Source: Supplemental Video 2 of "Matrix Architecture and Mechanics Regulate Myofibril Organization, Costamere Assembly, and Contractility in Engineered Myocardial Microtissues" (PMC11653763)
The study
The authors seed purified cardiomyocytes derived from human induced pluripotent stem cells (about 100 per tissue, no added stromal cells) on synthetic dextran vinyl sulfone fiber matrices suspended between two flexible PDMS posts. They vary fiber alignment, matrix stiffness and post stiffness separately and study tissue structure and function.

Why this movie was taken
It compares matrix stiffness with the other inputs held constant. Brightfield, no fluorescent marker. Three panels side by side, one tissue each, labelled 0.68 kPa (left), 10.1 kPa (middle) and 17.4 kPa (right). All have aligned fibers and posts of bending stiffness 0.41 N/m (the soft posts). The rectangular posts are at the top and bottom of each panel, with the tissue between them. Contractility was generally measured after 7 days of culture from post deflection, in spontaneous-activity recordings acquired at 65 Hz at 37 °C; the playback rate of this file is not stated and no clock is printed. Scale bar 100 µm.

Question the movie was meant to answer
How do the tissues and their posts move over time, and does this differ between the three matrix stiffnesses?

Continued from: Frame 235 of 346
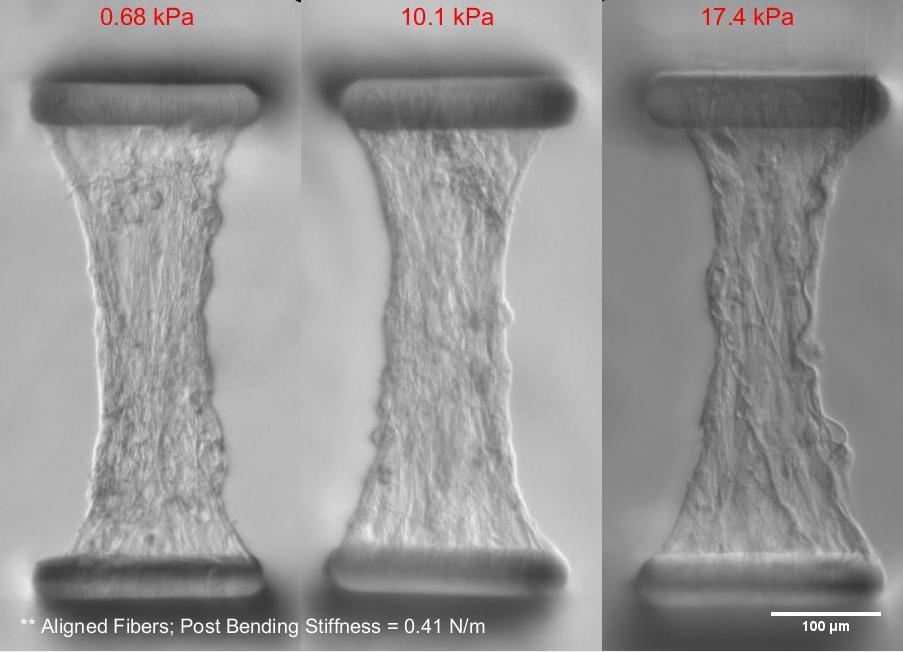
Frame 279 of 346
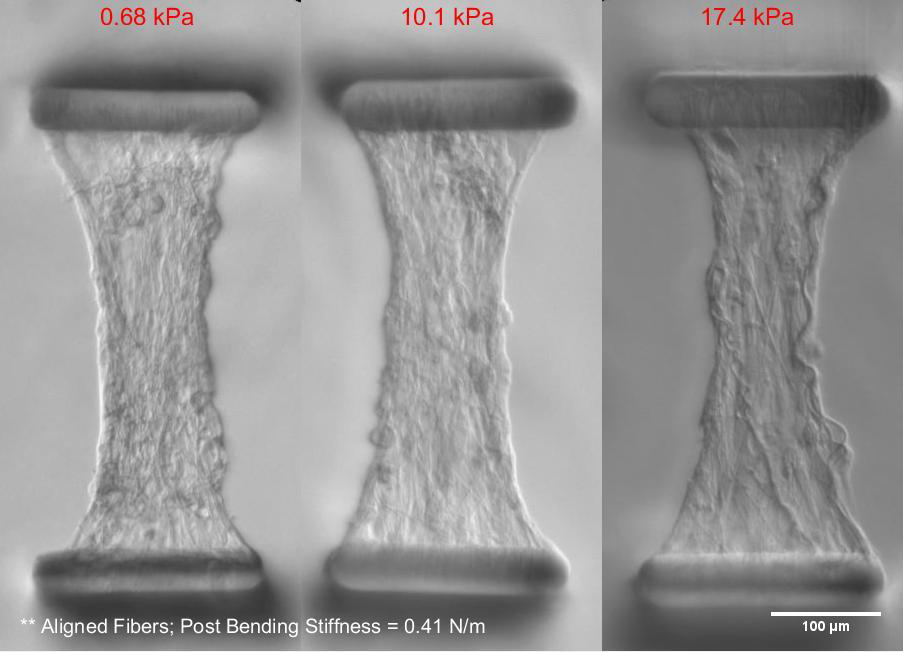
All three tissues contract within this interval. The cardiomyocytes at 17.4 kPa give a fifth twitch: both posts start inward near frame 250, peak near frame 261 at about 2–4 µm each (about 1.2 µN), and are back at rest by about frame 275. It comes 59 frames after the fourth and has the same size, so this tissue's rhythm is as regular as that of the softer ones.

The cardiomyocytes on the 0.68 kPa matrix then fire a fourth time after a full diastolic pause. Both posts hold their rest position until about frame 272, then are roughly 5 µm inward by frame 279 (just over 2 µN each), with the rounded cells near the upper post and the tissue above the lower post moving toward mid-length. This matches the rising phases at frames 34, 116 and 197, so successive phases are 81–82 frames apart. The near-constant spacing suggests that one pacemaking source, or a well-coupled group of cells, reaches threshold at the same pace each cycle.

The 10.1 kPa tissue begins its fifth twitch a few frames later and its posts are just over 1 µm inward, on its 68-frame rhythm.

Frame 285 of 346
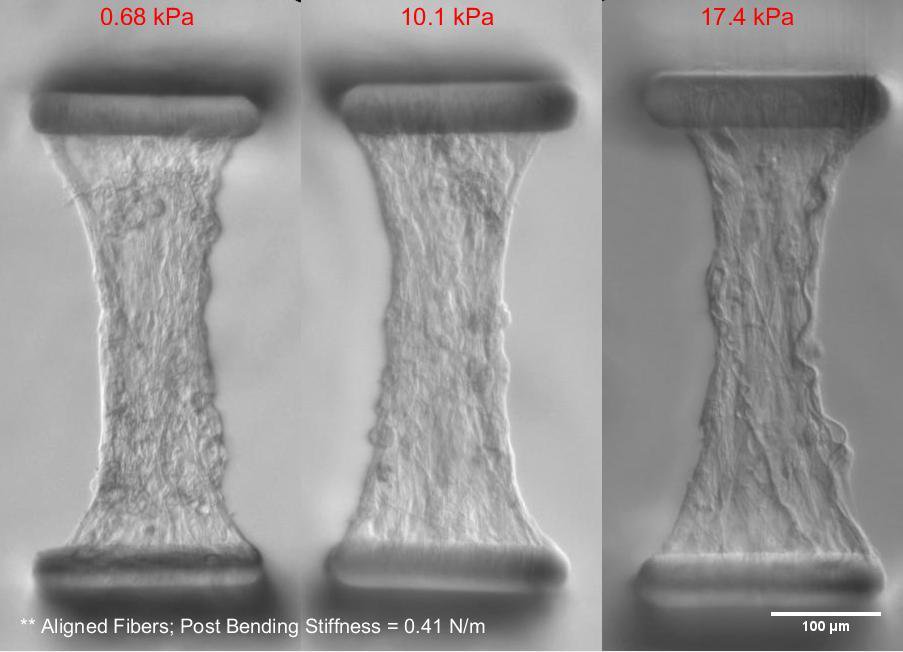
The cardiomyocytes on the 0.68 kPa matrix carry their fourth twitch to near-peak tension. The upper post moves inward by roughly another 4 µm and the lower by about 3 µm, with less gained per frame toward the end, bringing each to about 8–9.5 µm from rest (about 3.5 µN). The rounded cells near the upper post move inward too. The path again follows earlier beats, so contractile force shows no visible fatigue. The slowing is expected as cross-bridge force approaches balance with the strained posts and fibers.

The cardiomyocytes at 10.1 kPa drive their fifth twitch upward as well: both posts move toward each other by about 2–3 µm and are now 3–4 µm inward, close to the peak of its earlier beats. This comes 68 frames after the same phase near frame 217, supporting a regular rhythm. The two tissues overlap here only because their different periods happen to line up in this display.

The 17.4 kPa tissue rests after its fifth twitch.

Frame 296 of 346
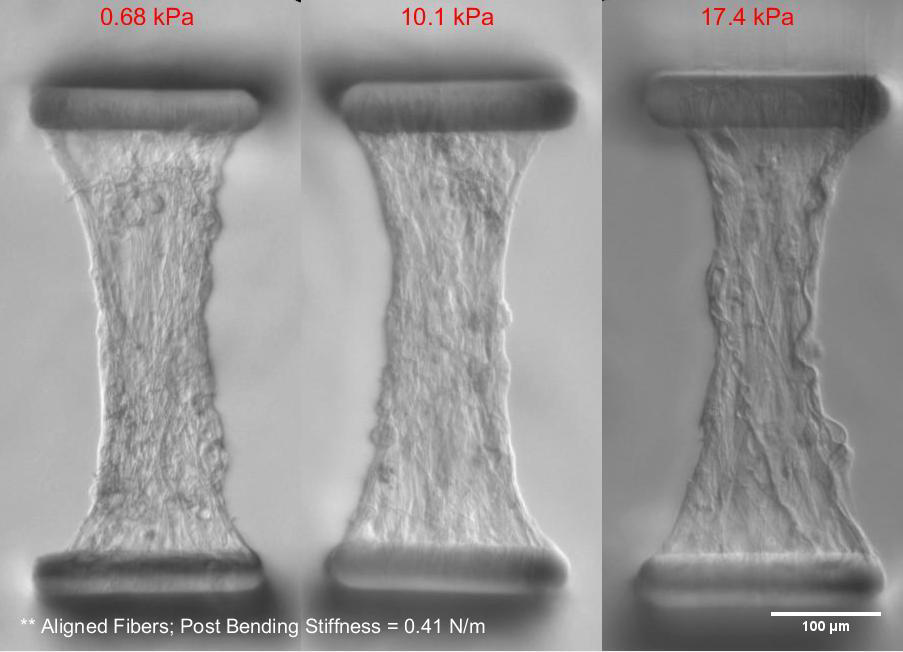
The cardiomyocytes on the 0.68 kPa matrix reach the peak of their fourth twitch near frame 289, then relax. Both posts change little from frame 285 to about frame 292, then swing outward by roughly 4–4.5 µm by frame 296, and the rounded cells near the upper post travel back out with that end. About half the added tension, nearly 2 µN per post, is released in about 60 ms if every 65 Hz frame is kept. The release begins about 82 frames after the third twitch's, matching the spacing of the onsets. Twitch duration is therefore as repeatable as the pacing, probably because action potential length and calcium removal vary little between beats.

The 10.1 kPa tissue peaks at almost the same time, near frame 290 and about 4–5 µm per post, holds to about frame 292, and then relaxes too: its posts have given back about 1.5–2 µm, some two-fifths of the excursion.

The 17.4 kPa tissue stays at rest.

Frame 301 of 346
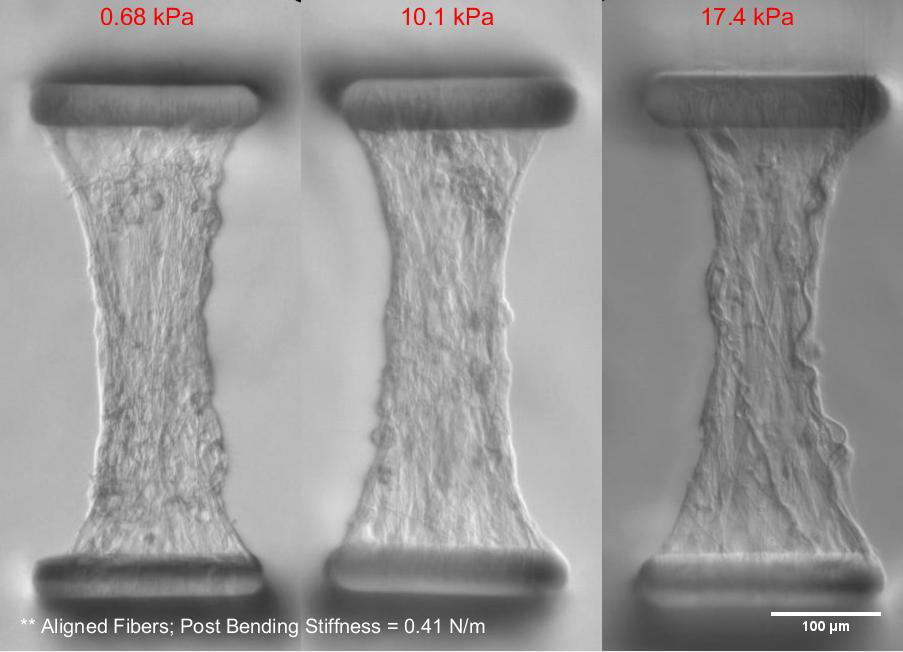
The cardiomyocytes on the 0.68 kPa matrix complete most of the relaxation of their fourth twitch. Both posts move outward by about a further 3 µm, mostly in the first few frames and then more slowly, leaving them about 1 µm from rest. The rounded cells near the upper post travel outward with that end. Roughly 1.3 µN per post is released, and the slowing tail is expected as few cross-bridges remain attached and the elastic recoil driving the tissue outward runs down.

The cardiomyocytes at 10.1 kPa nearly finish relaxing as well: the upper post moves outward by about 2.5 µm and the lower by just under 2 µm, carrying the dark cell cluster back toward the upper post and leaving both within about 0.5 µm of rest. This comes 68 frames after the same phase of the fourth twitch, so its relaxation, like its onset, keeps that rhythm, probably because calcium removal is equally repeatable.

The 17.4 kPa tissue shows no clear movement, resting between beats.

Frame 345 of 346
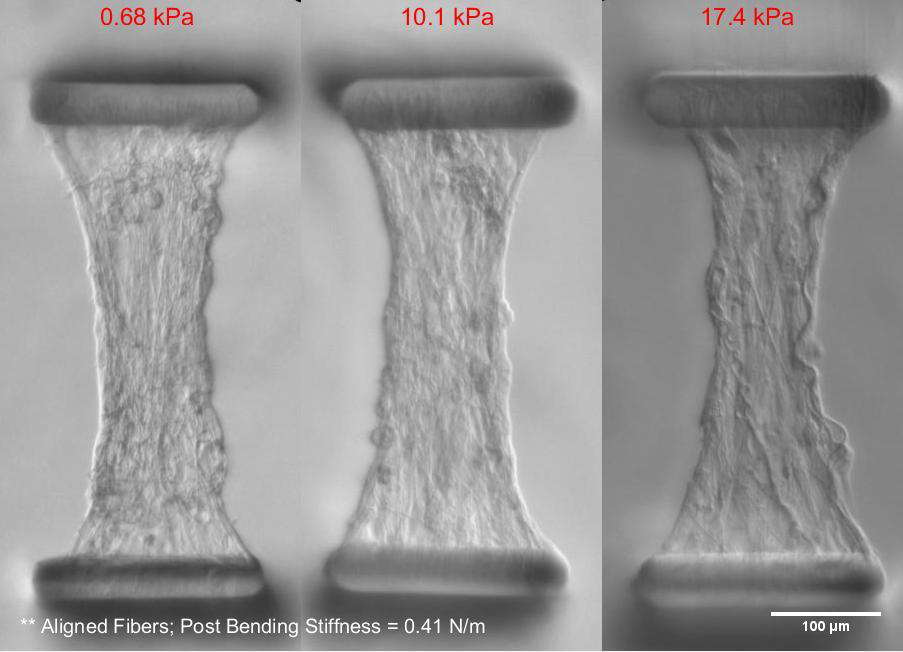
The cardiomyocytes on the 17.4 kPa matrix give their sixth twitch while the two softer tissues rest. Both posts and the cells beside them move toward mid-length from about frame 309, peak near frame 320 at about 2–4 µm each (about 1.2 µN if the posts are linear springs), and are within 0.5 µm of rest by frame 330. The ruffled mid-length edge moves inward and back with them, as expected for active contraction with elastic recoil. This peak comes 59 frames after the fifth and is the same size, so the tissue has beaten regularly throughout.

The 0.68 and 10.1 kPa tissues finish relaxing and stay still. In the last frame the 10.1 kPa posts have just begun to move inward, by about 0.2 µm, when its next beat is due.

Across the movie, peak post excursion falls from about 8–10 to 4–5 to 2–4 µm as the matrix stiffens. Stiffer fibers probably carry more of the myosin load, but with one tissue each, cell number or maturity could contribute. Beat interval also shortens, from 82 to 68 to 59 frames, which cannot be attributed to stiffness from single tissues.

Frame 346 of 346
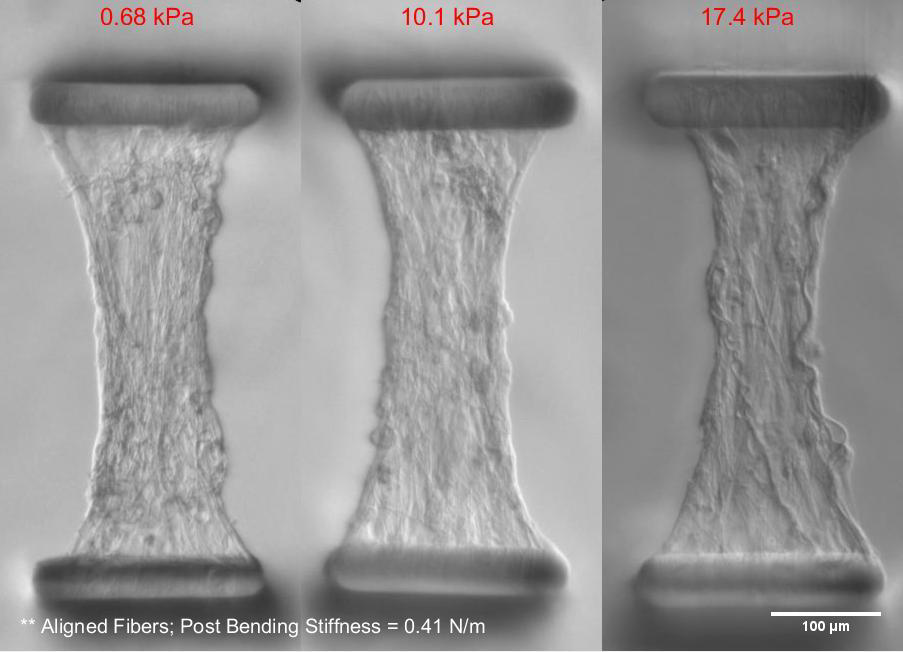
The cardiomyocytes at 10.1 kPa are starting a sixth twitch as the movie ends. Both posts move toward each other by about another 0.4 µm in this one frame (about 15 ms if every 65 Hz frame is kept) and are now 0.5–0.7 µm inward, 68 frames after the same early phase of the fifth beat. The movement is small but two-ended, and matches the first frames of the earlier onsets.

The 0.68 and 17.4 kPa tissues do not visibly change and stay in diastole, with posts and cell clusters at the same rest positions they reached after each earlier twitch. Returning to the same length to within about 0.1 µm after four and six twitches argues against lasting stretch or remodelling of the cells and fibers over these few seconds.

All three tissues keep inward-curved free edges at rest, so the cells and fibers probably carry a steady baseline tension. The twitch forces estimated from post movement are added to that baseline and do not measure it.

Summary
Each tissue is a small sheet of coupled human cardiomyocytes on aligned fibers. Spontaneous action potentials normally trigger calcium release, myosin pulls the posts together, and calcium removal lets the posts and fibers recoil. Times in seconds assume every 65 Hz frame is kept (about 5.3 s in total).

The 0.68 kPa tissue twitched four times, peaking near frames 44, 126, 207 and 289. Beats came about 82 frames apart (1.25 s), with each post moving 8–10 µm, or nearly 4 µN above resting tension.

The 10.1 kPa tissue gave five full twitches, peaking near frames 17, 85, 154, 221 and 290, and began a sixth in the last two frames. They came about 68 frames apart (1.05 s), with excursions of 4–5 µm, or almost 2 µN.

The 17.4 kPa tissue gave six twitches, peaking near frames 25, 84, 143, 202, 261 and 320. They came 59 frames apart (0.9 s), with excursions of 2–4 µm, or about 1.2 µN. Within each tissue the beats were nearly identical, and all three returned to the same rest length, so this is elastic beating rather than remodelling.

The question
In these three tissues, post movement differs strongly. Peak excursion, averaged over the two posts, falls from about 9 µm at 0.68 kPa (frame 289) to 4.3 µm at 10.1 kPa (frame 154) and 3 µm at 17.4 kPa (frame 320). The tissue shortens by about 5, 2 and 1.5% of its length between the posts. Every beat keeps this ranking. Twitches are also slightly briefer on stiffer fibers (17, 16 and 14 frames at half height), and beats come more often.

The movie answers only partly whether stiffness is the cause. Stiffer fibers probably carry more of the myosin load, so a smaller post force need not mean weaker cells: single stem-cell-derived cardiomyocytes on stiffer gels exerted more contraction stress (PMC3357596), while mouse iPSC-cardiomyocytes shortened most on the softest substrate tested (PMC8416903). With one tissue per condition, cell number or maturity could contribute. In the companion movie of random fibers, tissue ends moved about 2–4 µm with no fall as stiffness rose, so the trend may depend on alignment.

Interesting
1. At 17.4 kPa, one ruffled mid-length edge moved inward by about 3 µm in step with both posts, while the opposite edge hardly moved sideways. The tissue is therefore coupled from end to end but loaded unevenly across its width, perhaps because cells or fibers are denser on one side. Confidence is high for the movement and low for the cause. Displacement mapping with sarcomere and fiber staining would test it. The companion calcium movie, probably of other tissues, also shows near-simultaneous transients along the 17.4 kPa tissue.

2. Beats were very regular in all three tissues, and the interval shortened with stiffness. Without added stromal cells, the cardiomyocytes themselves probably pace the tissue. The companion calcium movie shows the same order on aligned fibers, but the random-fiber movie does not, and single cells showed no increase in rate on stiffer gels (PMC3357596). The difference could be chance. Confidence in a stiffness effect is low; voltage imaging of many tissues would test it.

3. Rounded cells near the upper post at 0.68 kPa travelled with every beat without spreading, by about the same 8 µm as the tissue around them. They could be poorly attached or dying passengers, or contracting cells that have not elongated on soft fibers. Confidence is low. Viability dyes, α-actinin staining and calcium imaging would tell which.

